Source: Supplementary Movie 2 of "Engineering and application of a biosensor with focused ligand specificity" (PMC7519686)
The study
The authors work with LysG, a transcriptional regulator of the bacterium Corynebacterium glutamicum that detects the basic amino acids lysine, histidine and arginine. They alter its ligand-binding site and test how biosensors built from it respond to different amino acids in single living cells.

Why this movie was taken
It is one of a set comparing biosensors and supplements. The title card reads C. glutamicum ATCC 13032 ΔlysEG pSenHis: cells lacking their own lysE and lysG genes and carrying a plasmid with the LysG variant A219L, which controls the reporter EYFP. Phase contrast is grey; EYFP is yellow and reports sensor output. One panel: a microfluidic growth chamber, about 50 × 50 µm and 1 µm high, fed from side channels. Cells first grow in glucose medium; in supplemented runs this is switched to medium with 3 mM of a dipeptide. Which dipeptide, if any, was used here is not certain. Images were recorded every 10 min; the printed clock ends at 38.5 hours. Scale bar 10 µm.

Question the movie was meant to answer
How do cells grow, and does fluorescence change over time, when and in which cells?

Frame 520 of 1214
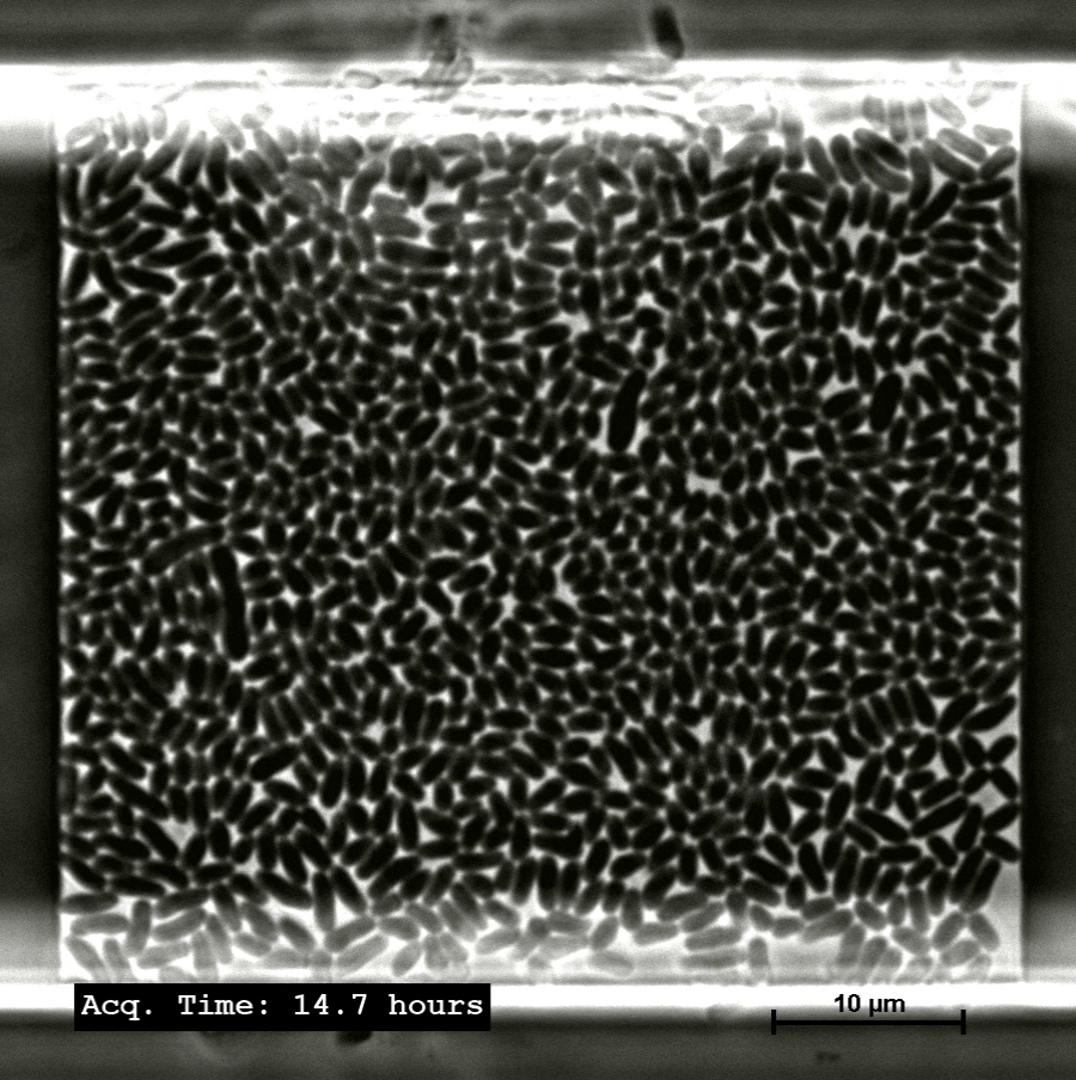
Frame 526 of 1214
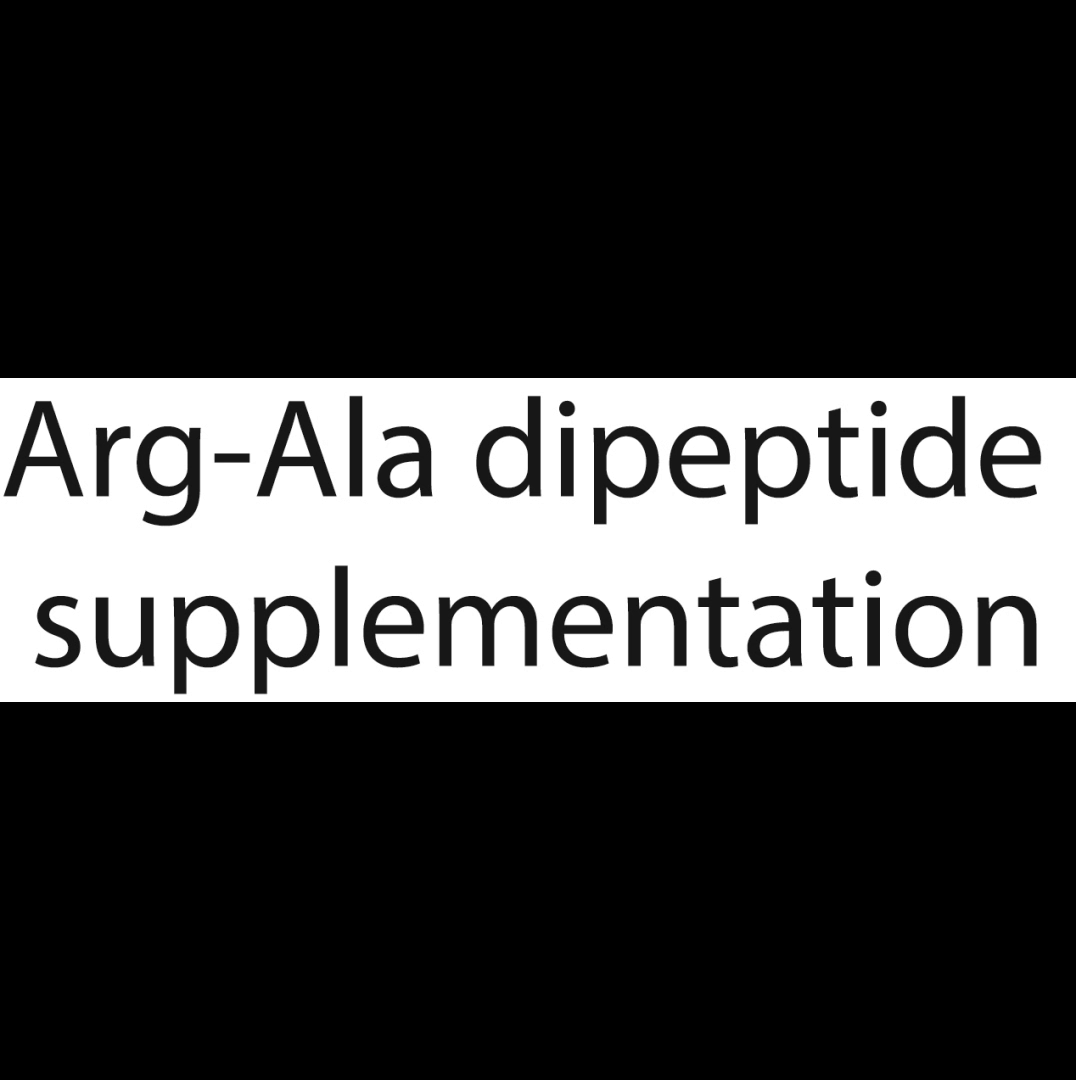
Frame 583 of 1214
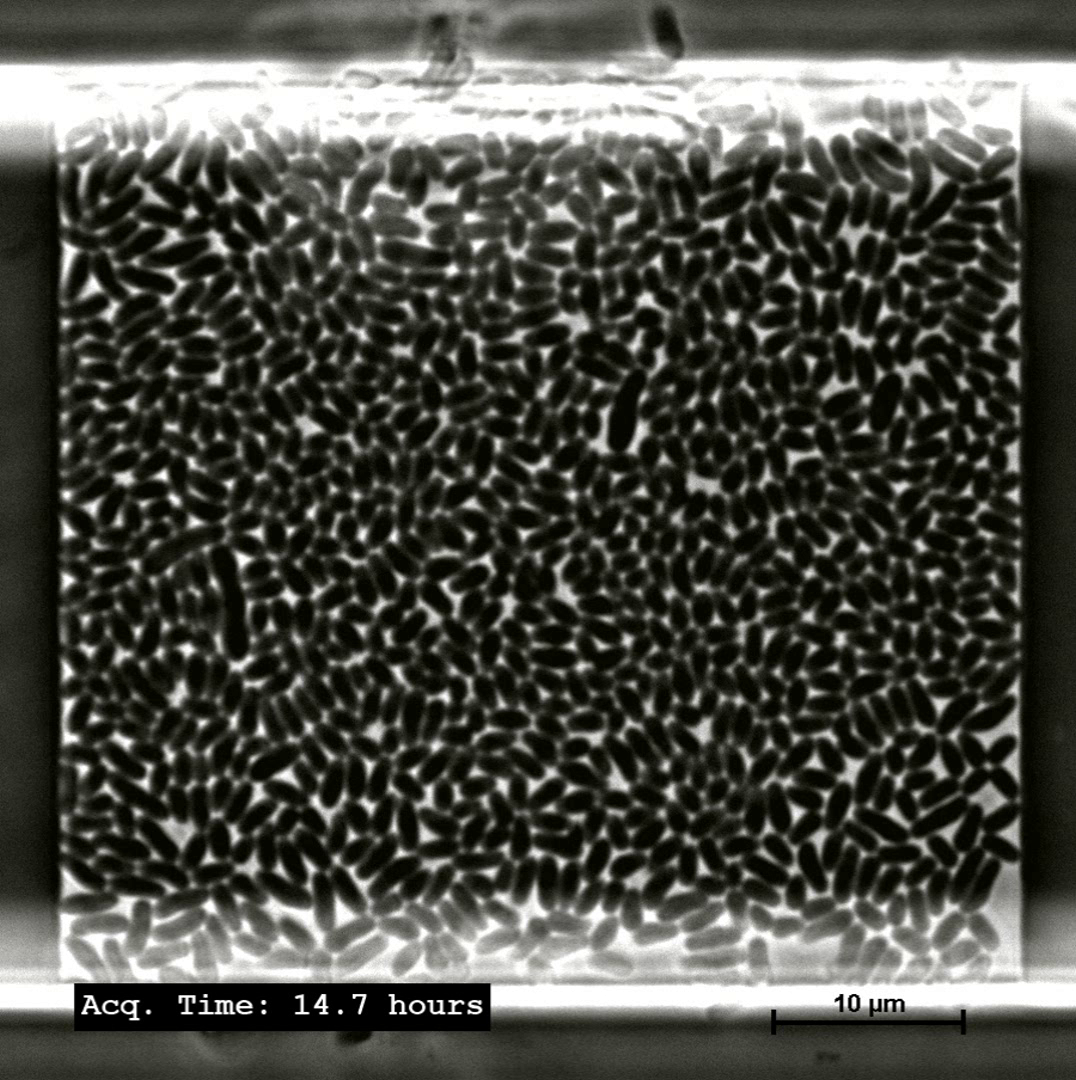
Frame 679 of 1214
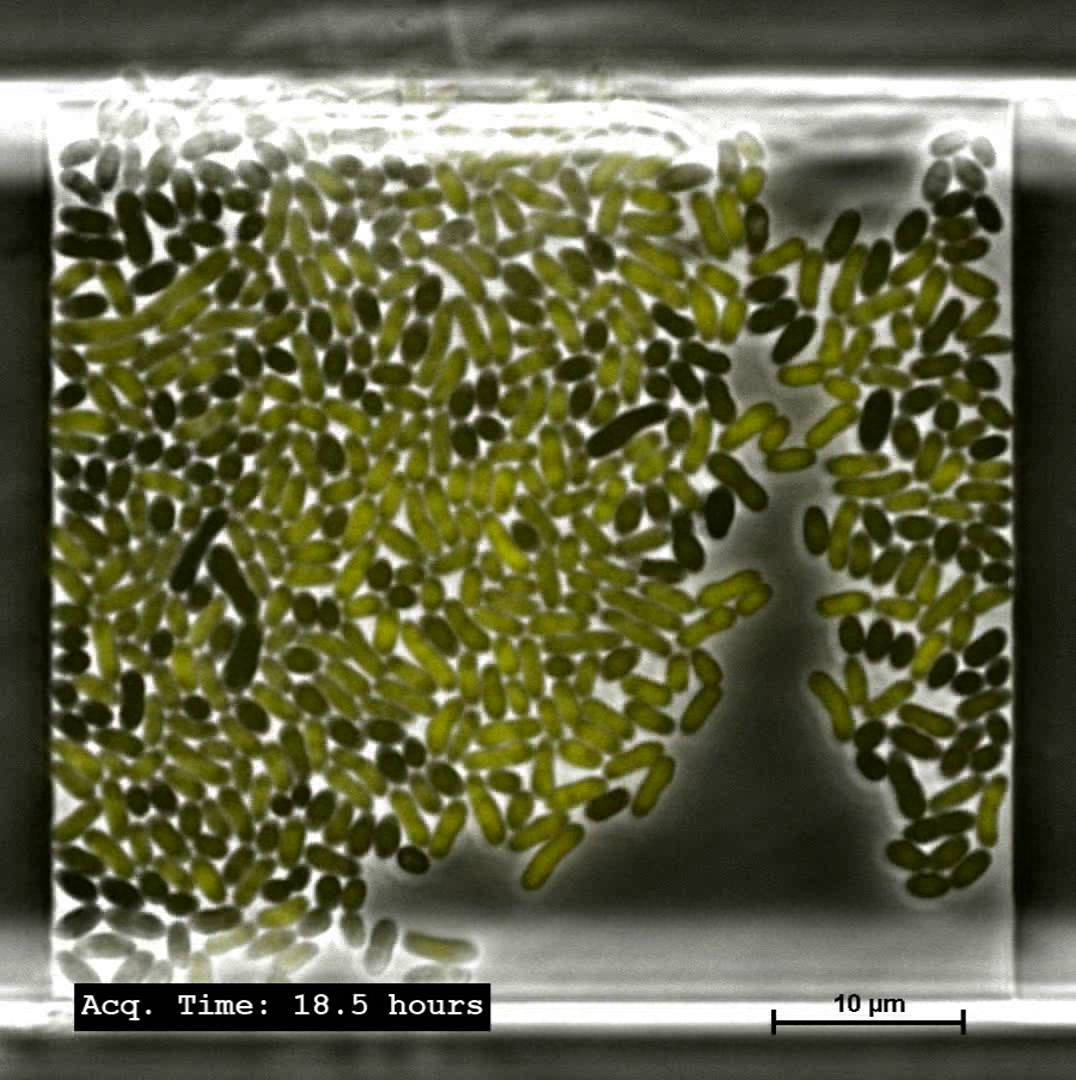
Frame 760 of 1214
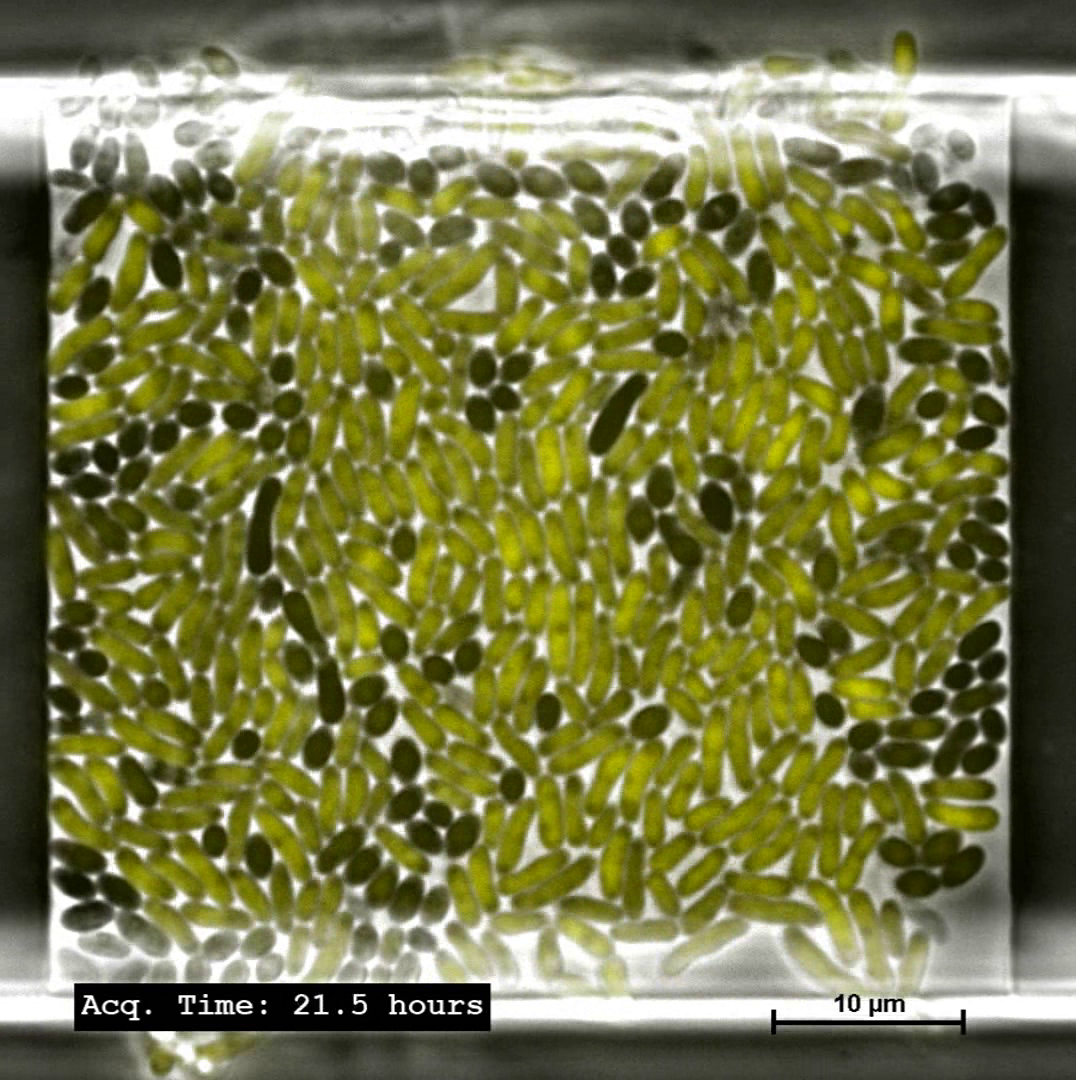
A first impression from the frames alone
Cells with a division defect before Arg-Ala are non-responders afterwards, and both halves of one stay dark. The conspicuous long rods visible at 14.7 hours, before the dipeptide, are among the dimmest cells at 16.5 to 18.5 hours and do not become responders. The longest pinches into two segments, and both stay dark and barely elongate. One long dark rod still sits unchanged at 38.5 hours. At least for this class, a state present before the challenge predicts sensor silence, and septation passes that state to both daughters. Damaged or metabolically inactive cells could fail to import or cleave the dipeptide or to make protein. Plasmid loss is another explanation, and if the medium contained a selecting antibiotic it could also cause the arrest; the background does not say. The sample is only a few rods.

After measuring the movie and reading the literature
Five overlong bacteria glowed weakly after dipeptide
Five of five overlong bacteria followed by hand in two movies, all already overlong before the dipeptide arrived, ended up glowing less than most of their neighbours, but they were picked because they stood out, most dim cells were ordinary in length, and late in the movie most overlong cells were bright.

The test this claim most needs, tracing every cell across the medium change, failed: 38 of 879 cells were kept, and they showed no link between length and later fluorescence. What remains is a small, selected sample: five of five over-long rods followed by eye in two movies were dimmer than their local median by about 19 h.

In this movie three rods were followed from about 10 to 12 h into the fluorescent phase. They missed division. Rod A went from 2.7 to 4.4 um in under two hours, then to about 5.5 um; rod C from 3.3 to 4.6 um more slowly. A and C were therefore growing, not dead. B was not reliably measured.

At frame 604 all were near baseline. At 640 they were below neighbours, but about a third of all cells were as dim, so 'among the dimmest' is too strong there. By 700 they read 21 to 41 beside local medians of 67 to 83. A separated into two pieces; both stayed dim and did not lengthen before being carried away after about 26 h. That is one rod, and neither half grew, so inheritance is not shown. Rod B is the dark rod at 38.5 h, 46 against 129. The rods are dim, not proven silent.

In the His-Ala movie of the same strain, two rods over-long before the switch were also dim at frame 701 (43 against 88, 28 against 76), although earlier one equalled its neighbours and the other is only at the 21st local percentile. I found them as dark rods and traced back, which favours the claim. Ala-Ala and Lys-Ala cannot test it. No clear case was seen in two pSenLys movies; in one, a short pair was dim early, so weak response does not need length.

Length as such does not predict silence. Late filaments are the brightest cells, and cells above 4 um were mostly bright at the end (22 against 4). The common dim class in Arg-Ala, 299 of 746 segmented objects at frame 700, has ordinary length.

The best reading is a rare failing state in these rods that arose before the dipeptide. Cause is untested: plasmid loss, DNA damage and metabolic failure cannot be separated without a second marker. The paper plots Arg-Ala heterogeneity and pictures such rods without comment that I found. Non-fluorescent dormant or dead cells after a switch are already described in a sister sensor strain. Only the prior over-length of five cells is added.

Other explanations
Probabilities overlap, since the causes below could underlie the best reading.
1. Selection: conspicuous dark long rods were noticed because they were dark (about 25%). For: H1 and H2 were traced backwards, and there is no full count of long pre-switch cells. Against: A, B and C are visible as the longest interior rods at 520, before any fluorescence.
2. Plasmid loss or low copy number (about 25%). For: sensor, reporter and kanamycin resistance share one plasmid. Against: no antibiotic in the chip passage. Untested.
3. DNA damage, SOS or prophage induction (about 20%). For: missed division with continued elongation. Untested.
4. Length itself lowers signal (about 5%). Against: late long filaments are the brightest cells, and cells over 4 um were bright v dim 1 v 1 at 700, 5 v 1 at 760, 22 v 4 at 1213 (segmentation splits some long rods).
5. Same cause as the common Arg-Ala dim class (about 15%). For: at 640 a third of cells are as dim. Against: two rods occur in His-Ala, and the abnormal shape precedes the dipeptide.
6. Imaging artefact (about 3%). Display scaling changes at the switch and at 679, but comparisons are within a frame. Glow from neighbours would raise, not lower, the rods.

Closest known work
NEAREST, PMC3895001 (opened, passages): C. glutamicum eYFP amino-acid sensor (Lrp) in similar chips. Same: some non-fluorescent cells always occur after a medium switch, classed as lysing, dormant or dead, leaky, or slow-growing without production, with lineage trees and a constitutive plasmid-borne E2-Crimson marker. What is left as new: only that the weak cells here, 5 of 5, were already over-long before the switch, and that this was seen with two dipeptides.
PMC4625966 (opened, passages): calcein-AM separates growing, non-growing active and non-viable dark C. glutamicum in chips; elongated cells after iron limitation or ampicillin. Differs: dye, no sensor, no pre-challenge length test found.
PMC10899753 (opened, passages): E. coli losing a ccd plasmid filaments; losing an empty plasmid leaves about 2 um. Differs: species and toxin-antitoxin plasmid.
PMC8594916 and PMC6173762: abstracts only, single-cell growth and prophage induction in C. glutamicum.

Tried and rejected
Automatic tracing of all cells from 523 to 658: failed between 523 and 604 (median match 0.37-0.40); 38 of 879 kept; rho 0.001 at 640 and 0.07 at 658, and one kept cell of 53 px (2.8 um) was about as bright as the population (41), against the claim but unreliable. First segmentations merged or over-split cells. Automatic rod length failed for A after 448 and gave unusable values for B (none, 3.0 and 5.69 um). B read slightly above its neighbours at 604 (10.5 v 8.5). Arg-Ala-specific cause: weakened by Movie 3. 'Long cells are dim': rejected by bright late filaments. 'Length explains the common dim class': not supported, median length of dim v bright 1.56 v 1.63 um at 700.

